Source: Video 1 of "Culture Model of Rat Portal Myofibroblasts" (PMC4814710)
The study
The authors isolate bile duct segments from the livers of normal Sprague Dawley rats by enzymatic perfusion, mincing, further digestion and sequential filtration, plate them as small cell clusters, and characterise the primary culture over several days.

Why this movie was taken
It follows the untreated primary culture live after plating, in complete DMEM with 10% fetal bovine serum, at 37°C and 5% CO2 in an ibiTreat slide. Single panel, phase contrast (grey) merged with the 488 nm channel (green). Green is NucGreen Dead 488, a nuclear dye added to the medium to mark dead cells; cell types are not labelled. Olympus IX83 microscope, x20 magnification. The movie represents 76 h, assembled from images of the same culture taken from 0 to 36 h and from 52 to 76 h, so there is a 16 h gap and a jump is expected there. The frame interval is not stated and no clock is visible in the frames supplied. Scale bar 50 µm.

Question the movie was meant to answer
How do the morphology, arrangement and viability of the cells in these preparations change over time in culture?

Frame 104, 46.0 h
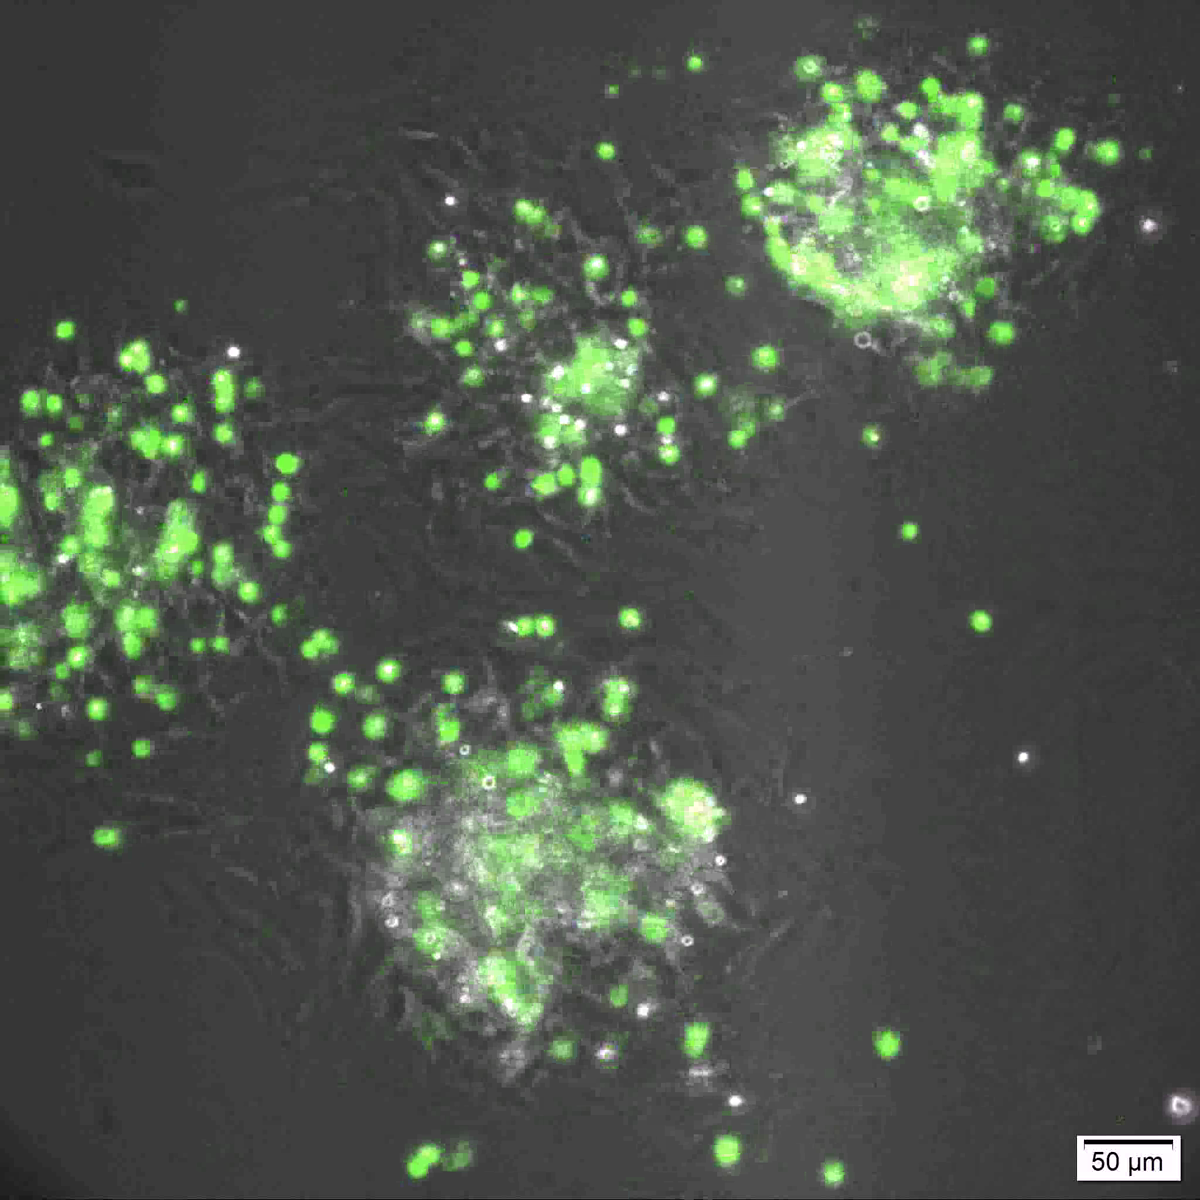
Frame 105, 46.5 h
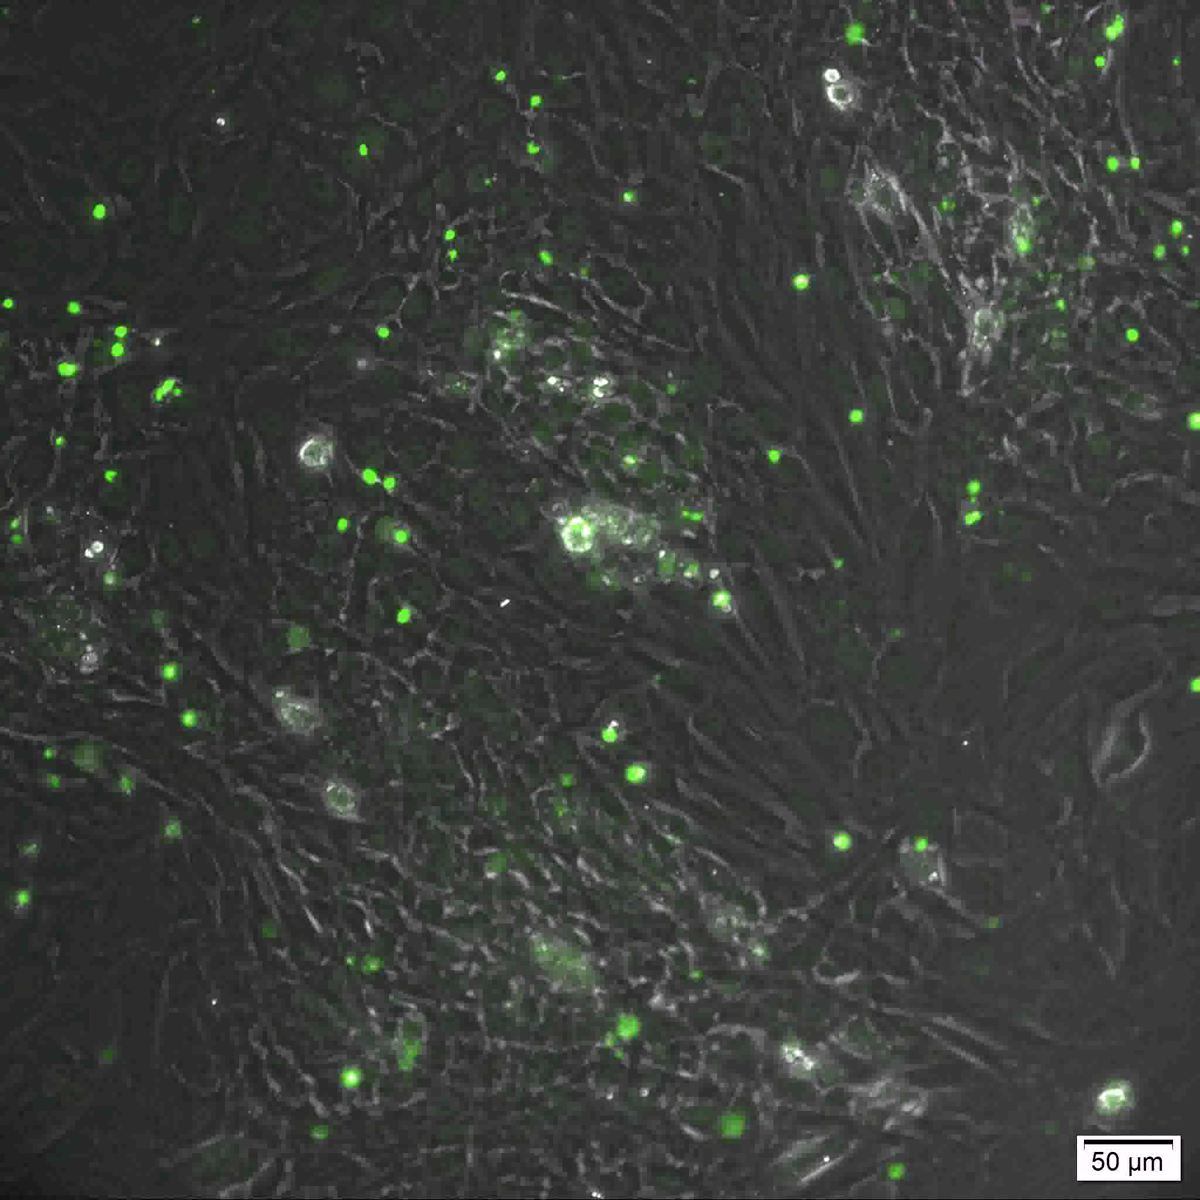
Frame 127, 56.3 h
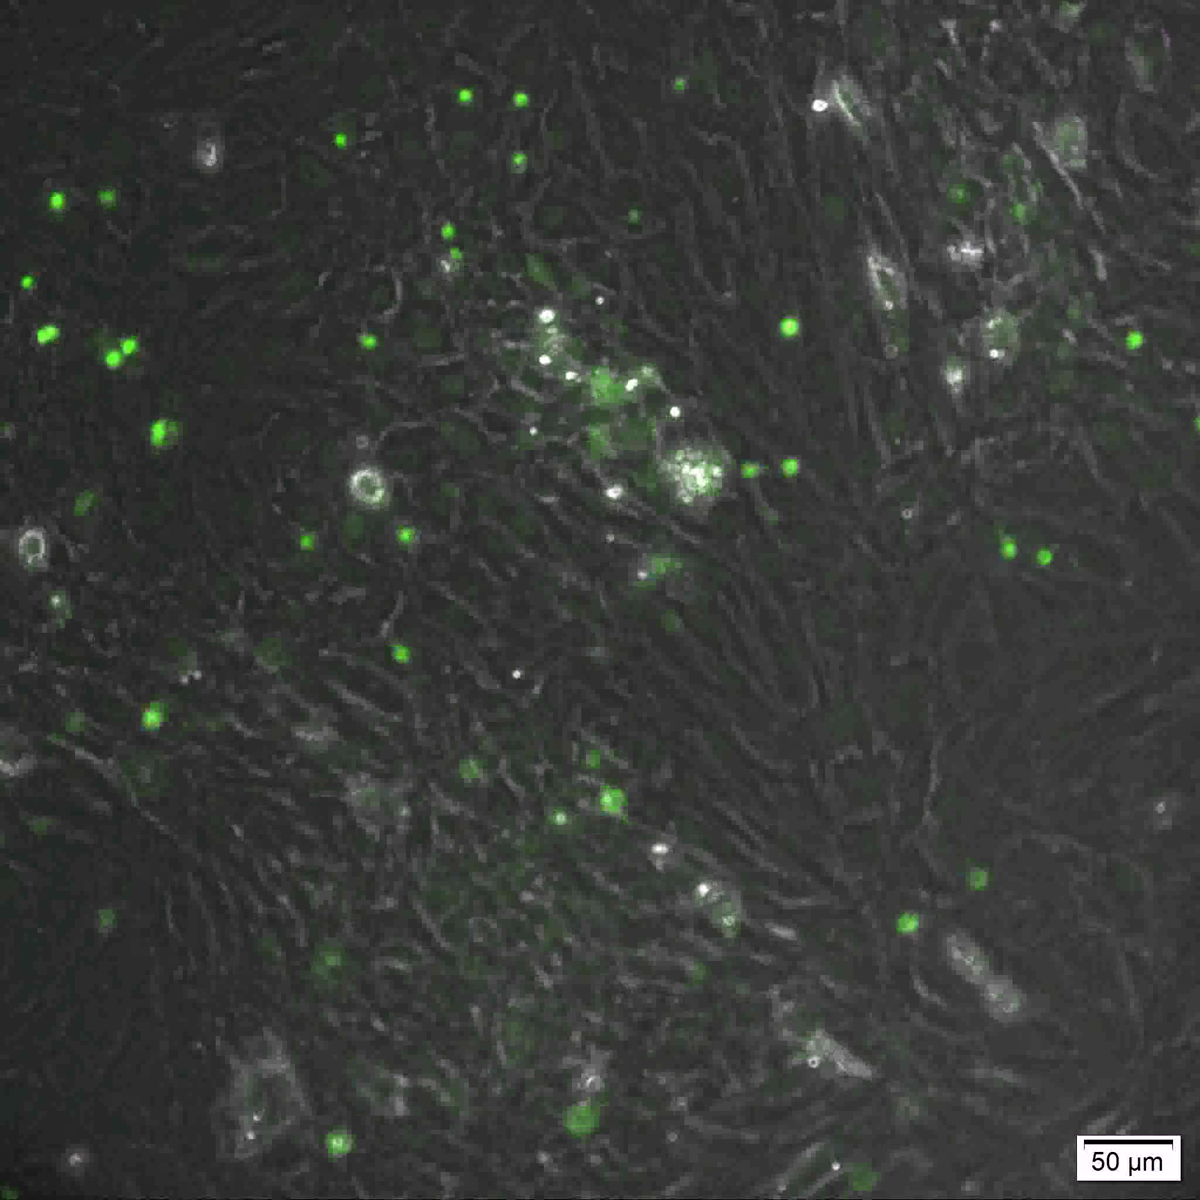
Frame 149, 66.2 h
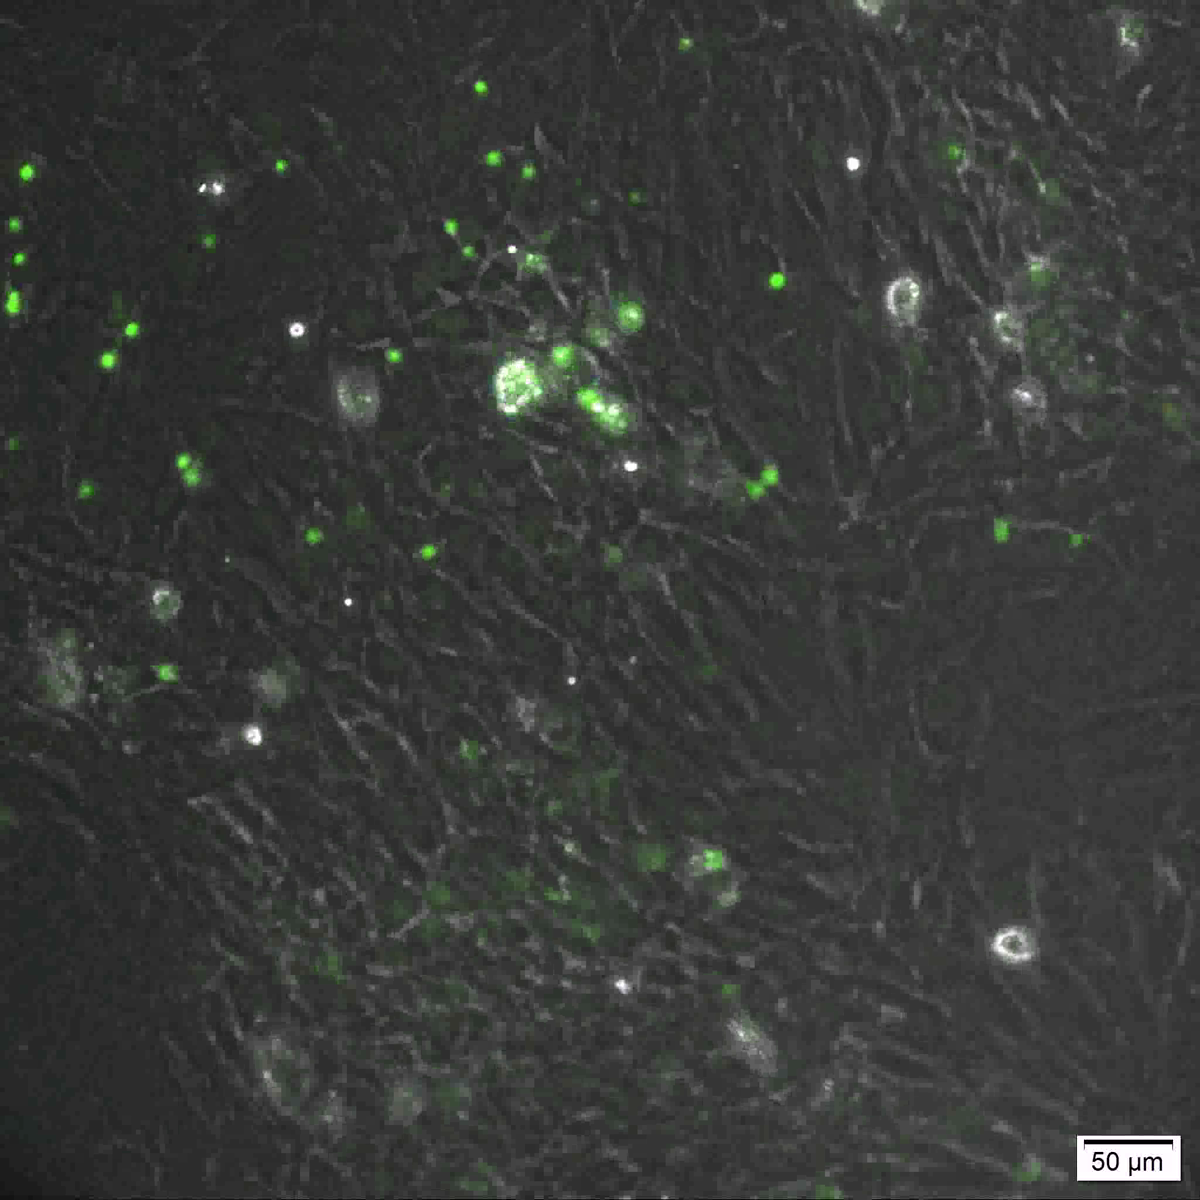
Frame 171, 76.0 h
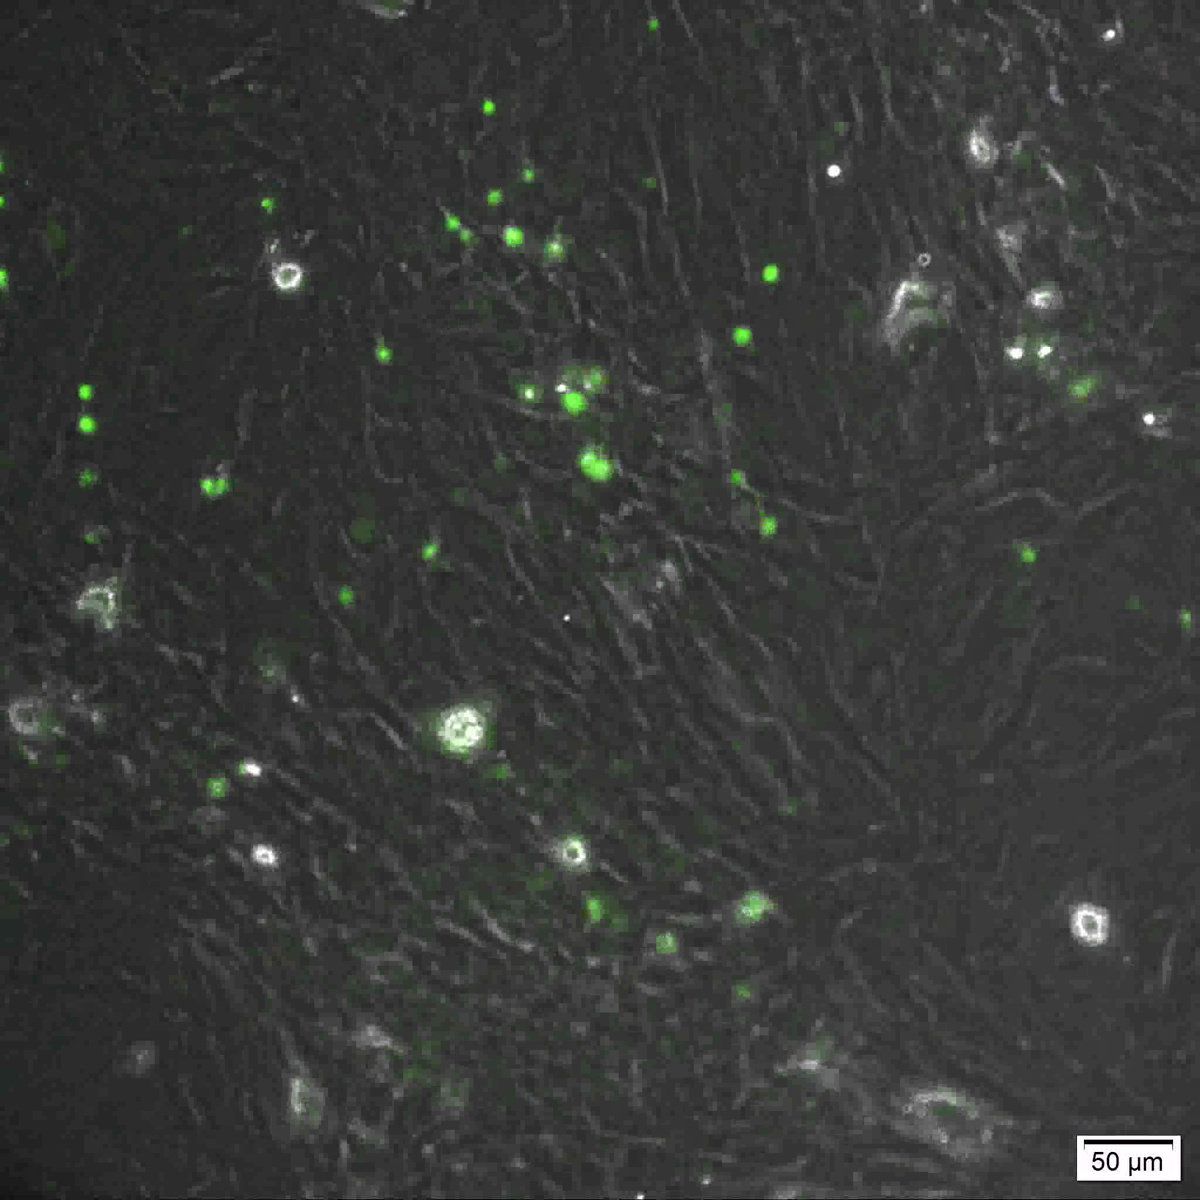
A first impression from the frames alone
One large granular cell gathers dead bodies for many hours, then leaves and roams about 200 µm away. Seen: a large, granular, partly labelled cell moves among the central debris, is ringed by marked bodies near 61 h, carries labelled granules near 63 h, and after about 71 h migrates away on a winding path while dead cells near its route hardly move. Inference: directed movement with internal label fits a co-isolated macrophage that stays at a corpse-rich site and leaves as it is depleted. The background mentions no phagocytes. A departure caused by satiation, loss of find-me signals or chance cannot be separated from one cell.

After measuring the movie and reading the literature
A roaming cell lingers among corpses, then leaves
In a rat bile duct culture, one large grainy cell moved among the remains of a cell cluster, lingered there for about nine hours beside labelled dead bodies, then travelled about 190 micrometres away; measurement gives no sign that it pulled bodies in or carried more of them off, and its type is unknown.

When bile duct fragments are cultured in serum, the epithelium dies and spindle cells take over. The first reader saw one large granular cell gather dead bodies in the central remains, then leave. The tests that matter for a phagocyte came out negative or cannot be run, so that is said first: no identity marker exists, no uptake is seen to completion, and the body-pulling, label-gain and depletion tests all fail.

What is seen is one cell, one dwell, one departure. The cell is followed from frame 105, directly after the gap, to 171. It spreads, rounds up and moves along the debris, holds one place over frames 137-156 (net 22 um, 16 um/h), and then travels 191 um net at 65 um/h. Drift totals about 5 um, and 22 labelled bodies followed over the departure moved 1-24 um, mostly under 13. Movement of the cell is real.

Gathering is not supported. Label around the cell rises from at most about 150 to about 700 um2, but bodies within 31 um move 0.06 +/- 0.60 um per frame toward it, 31 of 59 links, the same as more distant bodies. An earlier positive estimate was a bias of using the cell's next position. Bodies brighten in place from dim patches and the cell comes up to them. A few captures into the merged blob could be missed.

Its weak green exceeds that of two other round cells but is no higher after the episode than before (20.7 against 24.6). Bright bodies stay behind at 143-144 and 162-163. Two or three remain at the site, with more compact label than before arrival. Speed does not significantly follow local label. The cause of departure is untested; wandering is enough.

A co-isolated macrophage is the best guess at about 50%, from form and from related liver cultures. The main rival is in the source paper: an occasional cytokeratin-positive migrating cell and day-3 cytokeratin-positive remnants. The H76 panels of Figure 2 probably show this cell further on, with green partly over and partly beside it, which does not settle inside or outside. The other figures and the primer table hold no macrophage marker.

Nearest known: fly macrophages slowed by apoptotic cells, and astrocytes that drag corpses in, which this cell is not shown to do. One unlabelled example remains, of low interest. Macrophage and cytokeratin stains of this field with separate channels would decide it.

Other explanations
1. Surviving epithelial cell or small epithelial remnant, with debris on it (about 25%). For: the paper reports an occasional cytokeratin-positive cell 'adhering and migrating on the substrate' at the cluster periphery, and cytokeratin-positive remnants on the cluster apex at day 3. Against: 191 um net in about 4.5 h with reshaping looks more amoeboid (judgement).
2. Loosely attached dying cell or aggregate moved by the monolayer or medium (about 12%). For: round at the end, green-positive, a 50 um step then a partial reversal at 169-171. Against: spread forms earlier; 22 bodies nearby and elsewhere did not move with it.
3. Rounded fibroblast or other non-professional phagocyte (about 10%). For: non-professional cells can gather corpses. Against: unlike neighbouring spindle cells.
4. Drift, splice or tracking error (about 3%): drift about 5 um; frame differences after 105 show only a regular rise every ten frames, probably compression.
For 'gathers': in-place brightening plus the cell moving up to bodies fits the null radial result. For 'leaves when depleted': ordinary wandering, n=1.

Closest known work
Nearest, opened: PMC7428013: Drosophila macrophages facing excess apoptotic cells migrate more slowly, rescued by removing apoptosis, with no or little correlation of speed with vacuolation. Same: slow among corpses. Differs: identified macrophages, many cells, in vivo, genetic test; ours is one unidentified cell with a non-significant speed-label relation.
PMC3312890, opened: cultured astrocytes adhere to corpses and drag them to the cell body, filmed. Same question of gathering; differs because those cells do not migrate and ours shows no pull.
PMC13511627, opened: live imaging of motile Kupffer cells and telocyte-like cells in rat liver culture; no corpse dwell in passages read.
PMC9775184, opened: macrophages propagate with fibroblastic cells from minced mouse liver; no corpse tracking in passages read.
PMC7612538, abstract opening only: live tracking of fly macrophage corpse clearance.
Left as new: only one unlabelled example in a portal myofibroblast primary culture.

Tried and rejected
Gathering: my first positive radial estimate (2.2 um/frame) vanished when measured toward the cell's starting position and against distant bodies (0.06 against 0.03). Lasting gain of label: 24.6 before, 20.7 after. Depletion: more compact label after than before arrival. Slowing with label: p 0.19-0.29. Repeat in 2 other cells: none. Drift and splice as causes of movement: rejected. Cannot be run: CD68/CD163 or cytokeratin identity, inside-versus-outside label (no z, no raw channels through the movie; merge saturates over bright phase), macrophage depletion, apyrase.

